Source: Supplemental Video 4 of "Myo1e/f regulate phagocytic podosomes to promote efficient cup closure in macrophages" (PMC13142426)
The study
The authors use CRISPR to remove two class I myosins, Myo1e and Myo1f, from RAW 264.7 mouse macrophages. They compare these double-knockout cells with wild type during Fc-receptor phagocytosis of IgG-coated targets.

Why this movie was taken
It is a live lattice light-sheet example of a macrophage meeting a soft bead (DAAMP, about 8.8 µm across, about 1 kPa). The main text cites it for knockout cells, but its legend says wild type, so the genotype is not certain. Left panel: F-actin and bead; middle: bead alone; right: F-actin alone. F-actin is labelled by mEmerald-Lifeact (magenta to white, white brightest). The bead surface is coloured by local curvature, -0.3 to 0.3 steradians: purple convex, orange indented. The view was cropped and small specks filtered out; one frame was dropped. Stacks were taken every 6.24 s; the clock appears to be min:s, 00:00 to 18:36. Scale bar 10 µm.

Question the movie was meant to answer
How do F-actin and the shape and position of the bead change over time while the macrophage is in contact with it?

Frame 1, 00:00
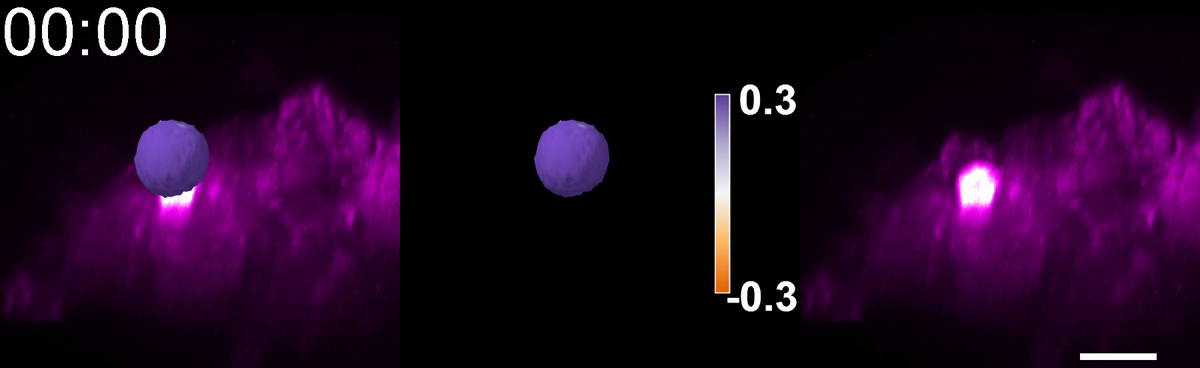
The system is a macrophage deciding whether to eat a soft, IgG-coated bead. Fc receptors bind the IgG and signal through Syk, PI3K and Rho-family GTPases, and Arp2/3 then builds branched actin that pushes the membrane around the target as a cup. In other work, podosome-like actin teeth within the cup press into the target, while actomyosin contraction can squeeze it. Myo1e and Myo1f link membrane to actin and are thought to control membrane tension and the organization of cup actin. The genotype here is uncertain, so one cell cannot reveal what their loss does. Because the bead is only about 1 kPa, its surface serves as a force sensor: dents mark where the cell pushes.

Contact has already triggered a strong local response. Lifeact-labelled F-actin is concentrated in a compact patch beneath the bead, far brighter than in the rest of the cell, whose ruffled cortex stays dim. Fainter actin protrusions around the bead's outer side, seen in the actin-only view, may be an early cup rim, but no closed ring surrounds it. The bead remains nearly spherical and convex almost everywhere, so despite the dense actin no substantial deformation is resolved yet. This is probably early engagement, with most of the bead still outside the cell.

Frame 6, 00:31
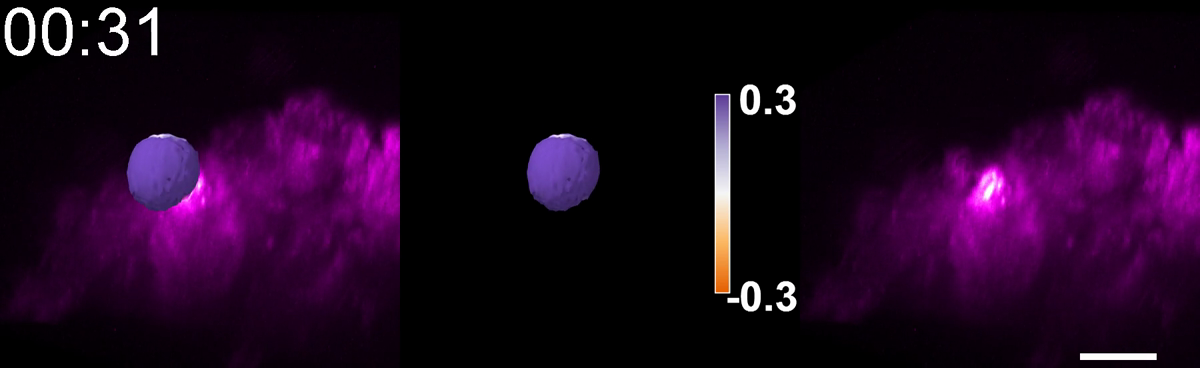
The macrophage is dismantling much of its initial actin patch while the bead shifts toward the cell body. Over 31 s, the dense Lifeact-labelled patch shrinks to a small, uneven streak, losing most of its brightness early, while the surrounding cortex stays similar, so this is local actin loss or dispersal rather than general bleaching. Cofilin-driven disassembly outpacing Arp2/3 assembly would fit, but neither is labelled.

The bead moves about 2 µm, mostly in the last 12 s, after much of the patch has gone. The remaining actin stays almost in place, so the bead slides or rolls past it and the streak ends up at its side. Retrograde cortical flow may be pulling it, though rolling or tilting of the contact is also possible.

The bead remains convex. A flattened spot near the actin, clearest at 00:18, fades by 00:31, so no sustained dent has formed. No closed actin ring is visible, and engulfment remains unproven.

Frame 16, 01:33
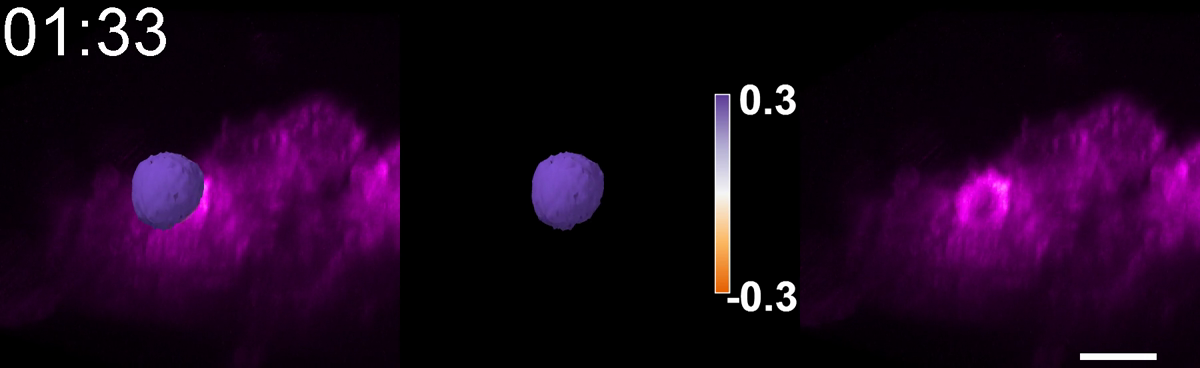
The macrophage is reorganizing its focal actin patch into a ring, the first clear sign here of a phagocytic cup. The Lifeact-labelled streak persists at first, loosens by 01:02, opens into a loop by 01:14 and is a nearly closed ring with a dim centre by 01:33. The earlier loss of the patch may therefore have been the start of remodelling rather than disengagement.

In other Fc-receptor cups, Arp2/3-built actin moves outward with the rim while PI3K-dependent phosphoinositide turnover clears it from the base; that probably applies here. The ring is about 7 µm across at its outer edge, narrower than the bead and offset toward the cell body, so it probably encircles the contact face, and the cup has yet to pass the equator.

The bead moves another 2–2.5 µm toward the cell body, first by about 00:49 and again after 01:21, with a pause while the loop opens. Pulling or rolling could explain this. The bead stays convex, its pale spots only transient, so the ring is not yet measurably squeezing it.

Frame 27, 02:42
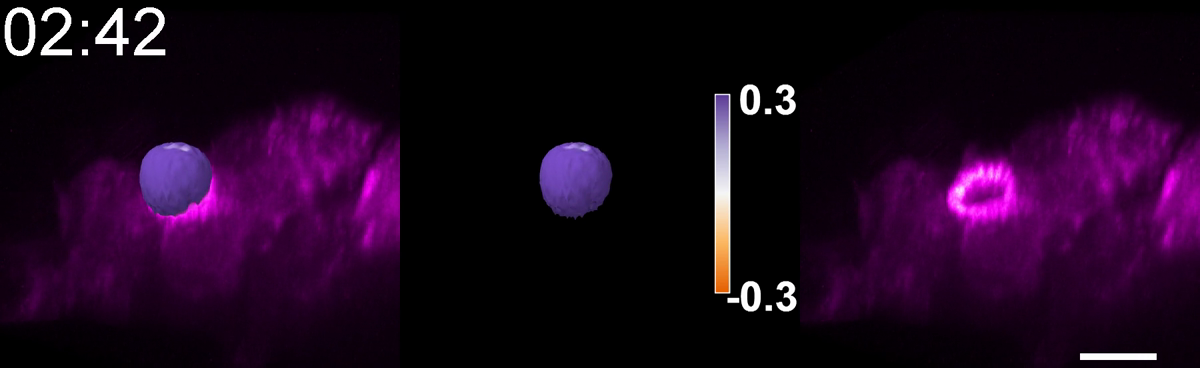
The macrophage is consolidating its loose actin loop into a dense, somewhat wider phagocytic cup. The Lifeact-labelled ring is uneven at 01:46, closed by 01:58, and brightens steadily after about 02:04 while the rest of the cortex changes little, so F-actin is accumulating locally. Its outer edge widens only modestly, from about 7 to 8.5 µm, approaching the bead's diameter. This fits Arp2/3-driven rim advance, though the ring's height along the bead is unclear, and the bigger change is in density. By 02:42 the ring breaks into short, radial bright segments, possibly the actin teeth described in other Fc-receptor cups.

The bead shifts about 2.5 µm sideways, away from the larger ruffled lobe, by 02:04. It then returns about 3.5 µm toward that lobe by 02:42 and rises nearly 2 µm away from the cell body. The ring follows the sideways motion both ways while the cell itself stays almost still, unlike the early patch the bead slid past, so cup and bead now seem mechanically coupled.

A flattened cap at the bead's pole away from the ring becomes slightly concave at 02:17 but mostly recovers by 02:29. Weak actin there could have pressed it, but a surface-reconstruction error is possible; sustained squeezing is still not evident.

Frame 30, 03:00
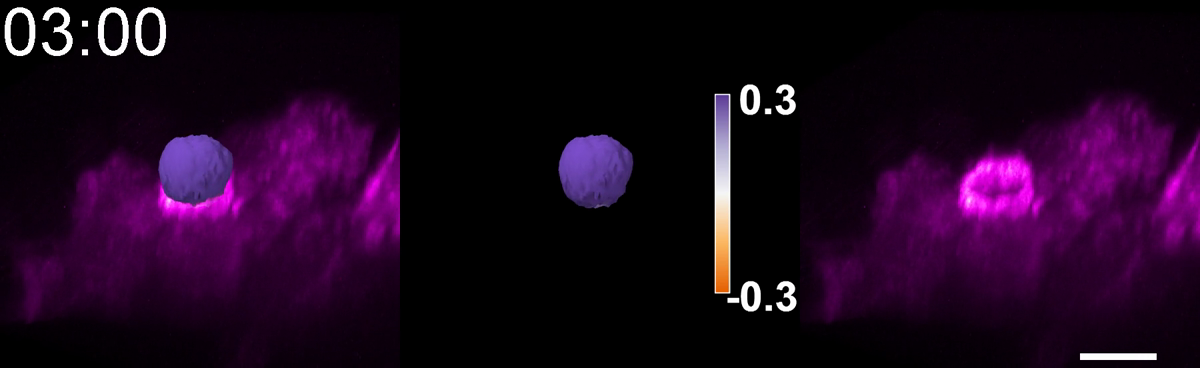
The macrophage is broadening its phagocytic cup from a sharp ring into a thicker actin collar. The Lifeact-labelled collar grows from about 9 to 9.5–10 µm across, now slightly wider than the bead, while its dim centre narrows and the crisp radial segments blur. Continued Arp2/3 assembly along the cup wall would fit, though a change in viewing angle could also thicken the projected ring. The persisting dim centre still fits actin clearance at the base.

Cup and bead travel together by 2–3 µm toward the larger ruffled lobe, supporting mechanical coupling. Actin, earlier strongest along one lower side, now spans the bead's underside, so the bead is better seated.

The outer flattened cap is gone by 02:48. Instead, a small flattened spot stays at the actin-facing base through 03:00, as nearby surface roughens. Cup actin is probably beginning to press there, but reconstruction noise remains possible, and no deep dent or engulfment is seen.

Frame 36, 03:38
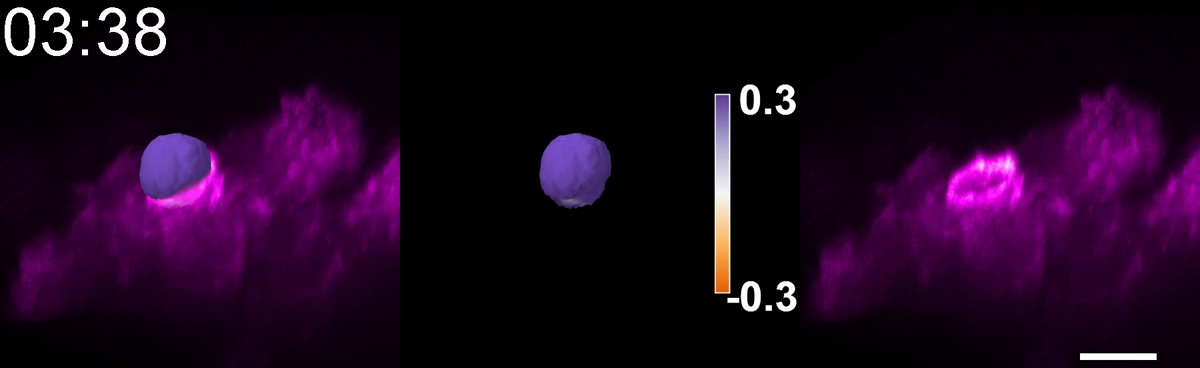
The macrophage is tilting and remodelling its cup rather than visibly advancing it around the bead. Cup and bead barely move until about 03:19, then shift 2–3 µm away from the larger ruffled lobe. The lobe and the cortex beneath the bead stay in place to within about 0.5 µm, so the cup and its cargo are moving over the cell rather than being carried by it. The Lifeact-labelled ring lags the bead by about 1 µm, so coupling persists but is not rigid.

By 03:38 F-actin is strongest and climbs highest on the lobe-facing flank, while the opposite wall is low and the dim centre looks more open. Locally biased Arp2/3 assembly would explain this, but so would tilting of the existing cup.

A small concave pit at the actin-facing base at 03:07 is gone 6 s later, and flattening at the outer pole flickers. The pit could be a brief actin-tooth push or reconstruction noise, so my earlier suggestion that sustained pressing was beginning is weakened. The bead remains largely convex and unengulfed.

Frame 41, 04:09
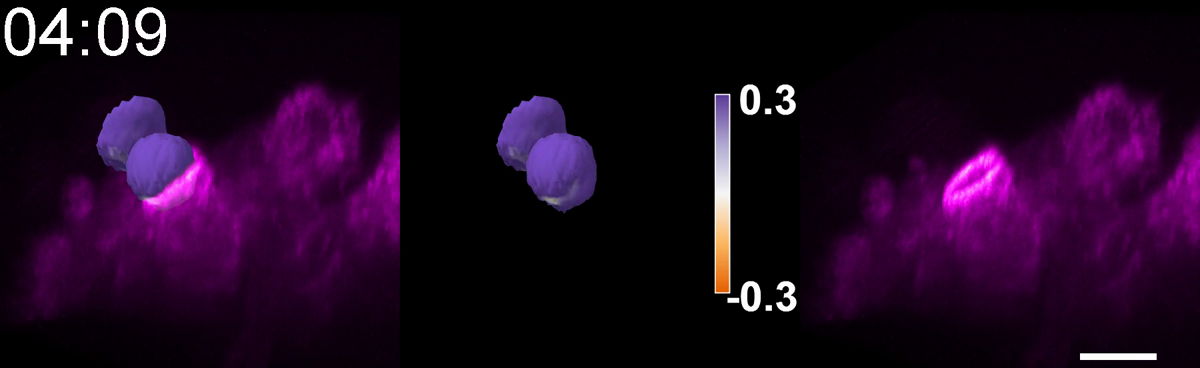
The macrophage is turning its cup so that it faces away from the larger ruffled lobe. From 03:38 to about 03:57, the Lifeact-labelled ring goes from a broad, jagged loop to a steep, narrow ellipse with two smooth bright walls, then largely holds that shape. The bead drifts 1.5–2 µm away from the lobe, with the ring still beside it. Real narrowing should squeeze a 1 kPa bead, yet the bead stays round, so tilting explains the ellipse better; the short actin segments may have merged or be seen edge-on.

A flattened patch stays on the actin-facing side, shifting around the bead before becoming faintly concave near its base at 04:09. Cup actin may be pressing weakly, but the patch is unstable.

A second bead appears beside the first at 04:09, too abruptly to be division of the target; it probably drifted in or newly passed the display filter. No strong actin patch marks it yet. The larger lobe's cortex now forms a dim-centred ring, perhaps a circular ruffle.

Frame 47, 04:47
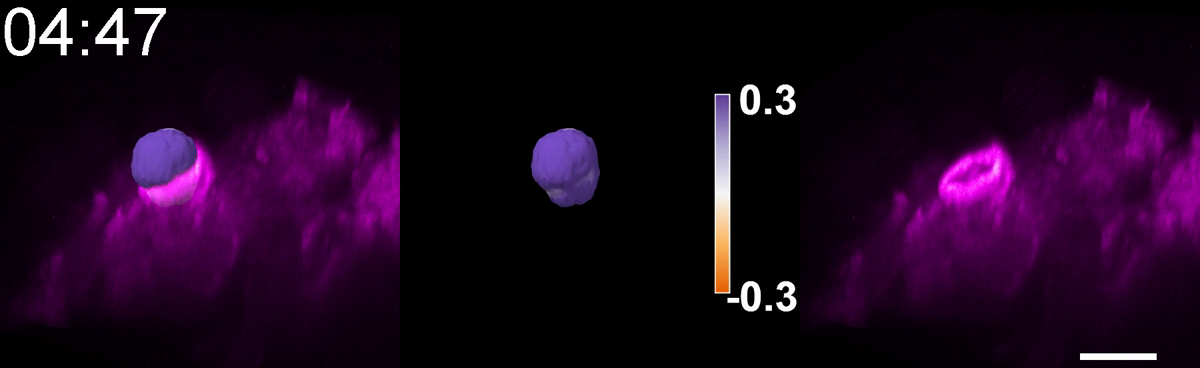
The macrophage is holding the bead in an established cup and may now be starting to squeeze it at the rim. The bead barely moves, while the Lifeact-labelled ring swings gradually from a steep to a shallower ellipse and its dim centre opens slightly, so the cup is partly reversing its earlier tilt. Actin stays bright around the cell-facing part of the bead, but the outer part remains uncovered.

The flattening on the actin-facing side no longer comes and goes. It forms a curved ledge at 04:22, stays as pale patches along the same line, and by 04:47 lies in a shallow groove that gives the bead a slight waist near the actin boundary. The bead also narrows by about 0.3 µm. Contractile actomyosin or a tightening rim could produce this, and reconstruction error is becoming less likely, though the indentation is still shallow. The outer pole also flattens at 04:40–04:47, where actin is weak.

The second bead is absent by 04:15, so its brief appearance gives no evidence of a second engagement. Meanwhile the larger lobe's circular ruffle breaks up into irregular, spiky ruffles, showing that its cortex keeps remodelling independently of the stable cup.

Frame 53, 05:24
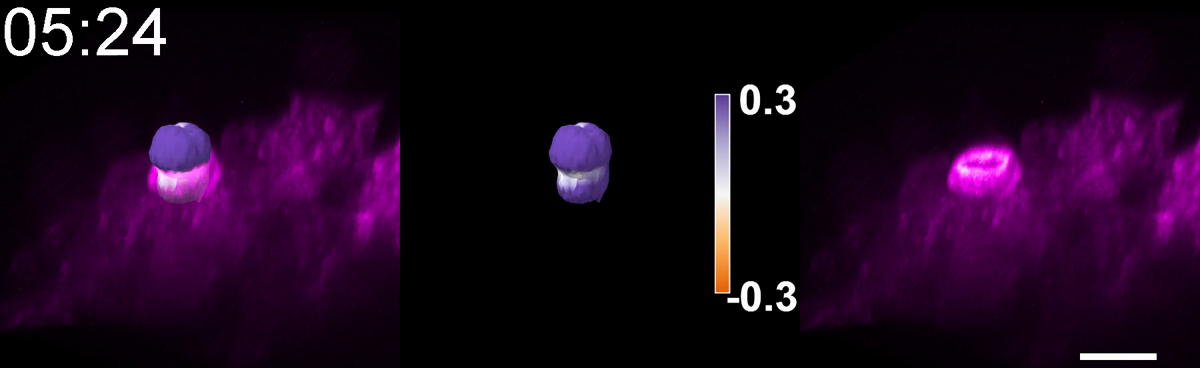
The macrophage is now squeezing the bead: the groove suspected earlier persists at every time point, which makes reconstruction noise a much weaker explanation. It starts as a shallow notch, becomes a sharper ledge by 05:05, and by 05:24 extends across most of the visible face. Its floor becomes faintly concave and the bead narrows from about 9 to 8.4 µm, leaving a domed outer part above a smaller, cell-facing part. The far flank stays smoother, so the constriction is uneven or only partly visible.

The groove lies along the near wall of the Lifeact-labelled ring, as expected if rim actin is exerting the force. This ring levels, brightens, and within the last 12 s or so begins to tighten, from about 9.7 to 8.3 µm across. The rest of the cortex changes little, so F-actin is being gathered locally. In other work on similar beads, Arp2/3-built teeth supplied most of the constriction, and myosin II added force mainly late in engulfment (PMC8585483); neither is labelled here.

Bead and cup shift together by about 2 µm toward the larger lobe. The outer dome remains uncovered, so the bead is being constricted before engulfment. A small dent at the outer pole at 05:24 may be transient.

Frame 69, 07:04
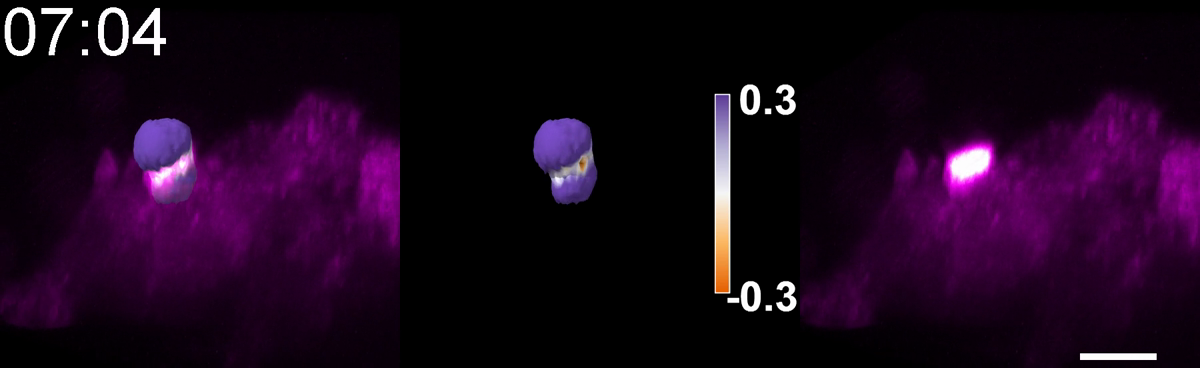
The macrophage is tightening its actin ring around the middle of the bead like a purse string, instead of advancing the cup over the outer half. The Lifeact-labelled ring shrinks from about 8.3 to 6 µm across, mostly by 05:55, and brightens strongly while the surrounding cortex does not, so cup F-actin is concentrating in this band. Its dim centre disappears by 07:04, but the bead still runs through it, so a thicker wall, tilt or display saturation must hide the opening.

The bead confirms real squeezing: its waist stays under the actin and deepens to about 6 µm, its two ends bulge, and it lengthens by about 1 µm. The groove turns oblique. On the flank nearest the larger lobe its floor becomes concave from about 06:33 and forms a clear pit from 06:51 to 07:04, so the push there is local and lasts many seconds. Arp2/3-driven protrusion probably supplies much of the force; myosin II may add to it.

The outer end moves about 2 µm away from that lobe while the cell-facing end lags, so the bead is bent or tilted as well. A mid-bead squeeze could precede closure, stalling or expulsion.

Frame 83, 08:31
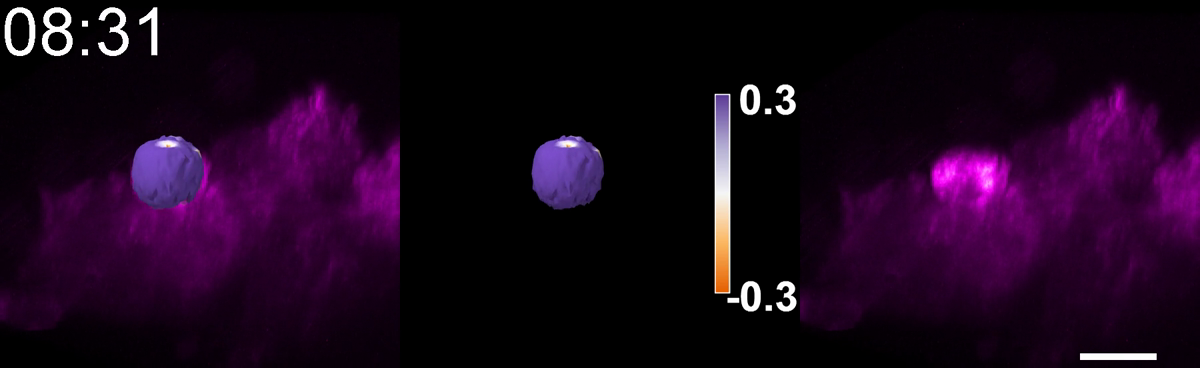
The macrophage's purse string has squeezed the bead out instead of closing over it. At 07:16 the cell-facing end is still pinched below the Lifeact-labelled band. By 07:35 only a small nub remains there, and by 07:48 the bead is nearly round and sits on a compact actin knot; it regains its full outline by about 08:06. Of the outcomes I left open, this fits expulsion. A ring tightening on the cell side of the widest part would push a soft, elastic bead outward, as modelled for similar beads before half engulfment (PMC8585483). The quick rounding shows the squeeze was elastic and has been released.

The emptied knot keeps a bright core past 08:00 and loses it by about 08:19, spreading into a jagged, dimmer actin collar about 10 µm wide by 08:31. Meanwhile the bead moves about 4 µm back toward the cell, while the surrounding cortex hardly moves. The bead was therefore probably never fully detached, and the macrophage is starting a second, broader cup, mostly behind the bead in this view. A small dent appears at the outer pole, but its cause is unclear.

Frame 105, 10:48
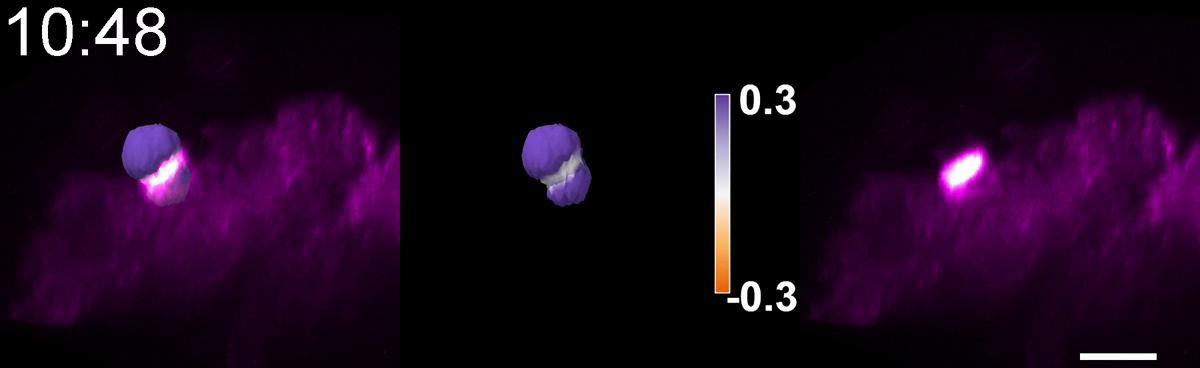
The macrophage is repeating its squeeze with the second cup, after a much shorter delay than the first. The jagged Lifeact-labelled collar closes into a ring about 10 µm wide by 08:56. The bead begins to indent beneath it by 09:09 and has a clear waist by 09:34, whereas minutes passed before the first cup made a lasting groove. Once tightening starts, however, the ring narrows from about 9.6 to 6 µm in about 40 s, the same pace as before. So the wait has shortened, but the contraction itself is no faster. Fc receptors and signalling left active from the first attempt may have primed the cell, though this is a guess.

The ring becomes an intensely bright band as the surrounding cortex stays dim. Its centre vanishes by 10:48, but the bead still runs through it, so tilt or display saturation must hide the opening. The deepening waist and about 2 µm of lengthening show true constriction, probably by Arp2/3-built actin, perhaps with myosin II.

The groove turns oblique as the outer lobe shifts outward, while the cell-facing lobe stays anchored. Dents at the bare outer pole come and go. With most of the bead still outside, expulsion could recur, but closure remains possible.

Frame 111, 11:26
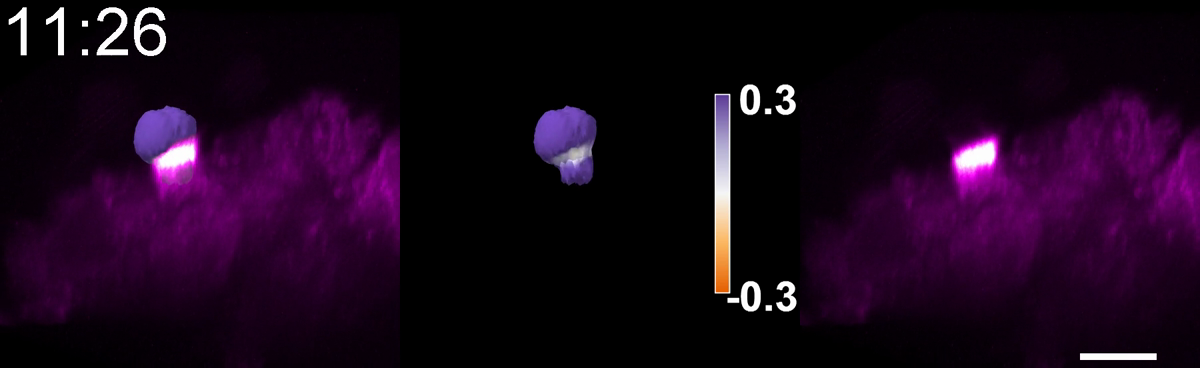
The macrophage's second squeeze appears to be heading for another expulsion: the constricting actin is forcing bead material out of the cup rather than closing over the outer half. Until about 11:13 the bead keeps its two lobes. The cell-facing one then shrinks to a narrow stem about 4.5 µm wide, from nearly 6 µm, while the outer lobe broadens slightly, making the bead mushroom-shaped. A similar nub came just before the first release, but this one is still gripped at 11:26.

The intense Lifeact-labelled band swings level and rides outward with the bead by 2–3 µm, farther than the surrounding cortex, so the grip has not slipped off. Dimmer actin trails from it around the stem as a sleeve, perhaps the cup wall being drawn out. Sustained actomyosin contraction would explain this, though myosin II is unlabelled, and tilting may exaggerate the lobes' change.

A concave pit in the groove at 11:07 is gone by 11:13, so it was at most a brief local push.

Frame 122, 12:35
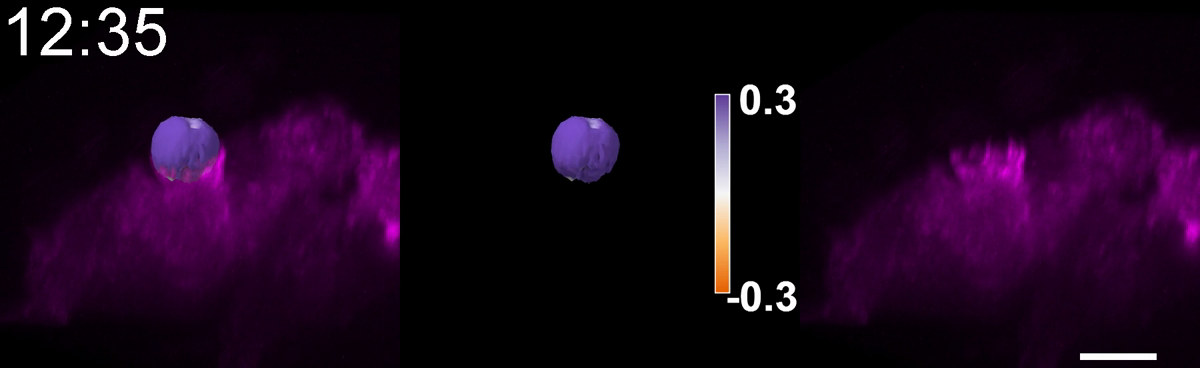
The macrophage has expelled the bead a second time, confirming what the mushroom shape suggested, and is already building a third cup. The gripped stem is gone by 11:38, and the bead sits on a bright actin knot, rounded but flattened on the actin-facing side. The fast recoil again shows elastic release: the band probably slipped off the cell-facing end. Recovery is less complete than after the first release. The bead fills out to only about 9 µm across by 12:35, against nearly 10 µm before, so it may be slow to re-expand, or its surface signal is weaker.

The knot stays intense until 11:38, then fades over the next 25 s or so, after the load is gone. By 12:10 Lifeact-labelled F-actin is a jagged collar, which reaches about 10 µm across by 12:35. Disassembly of the contracted band, with new Arp2/3-driven assembly at the contact, would explain this. Meanwhile the bead returns 3–4 µm toward the cell and its larger lobe, so it probably remained tethered, perhaps through IgG–Fc receptor bonds.

A lengthwise crease runs down the bead's bare outer half from 11:44, with a pit at 11:57. No actin lies on it, so it is not being pushed there; incomplete recoil or reconstruction error fits better. The same caution applies to the outer-pole dents and the concave patch at the base at 12:22.

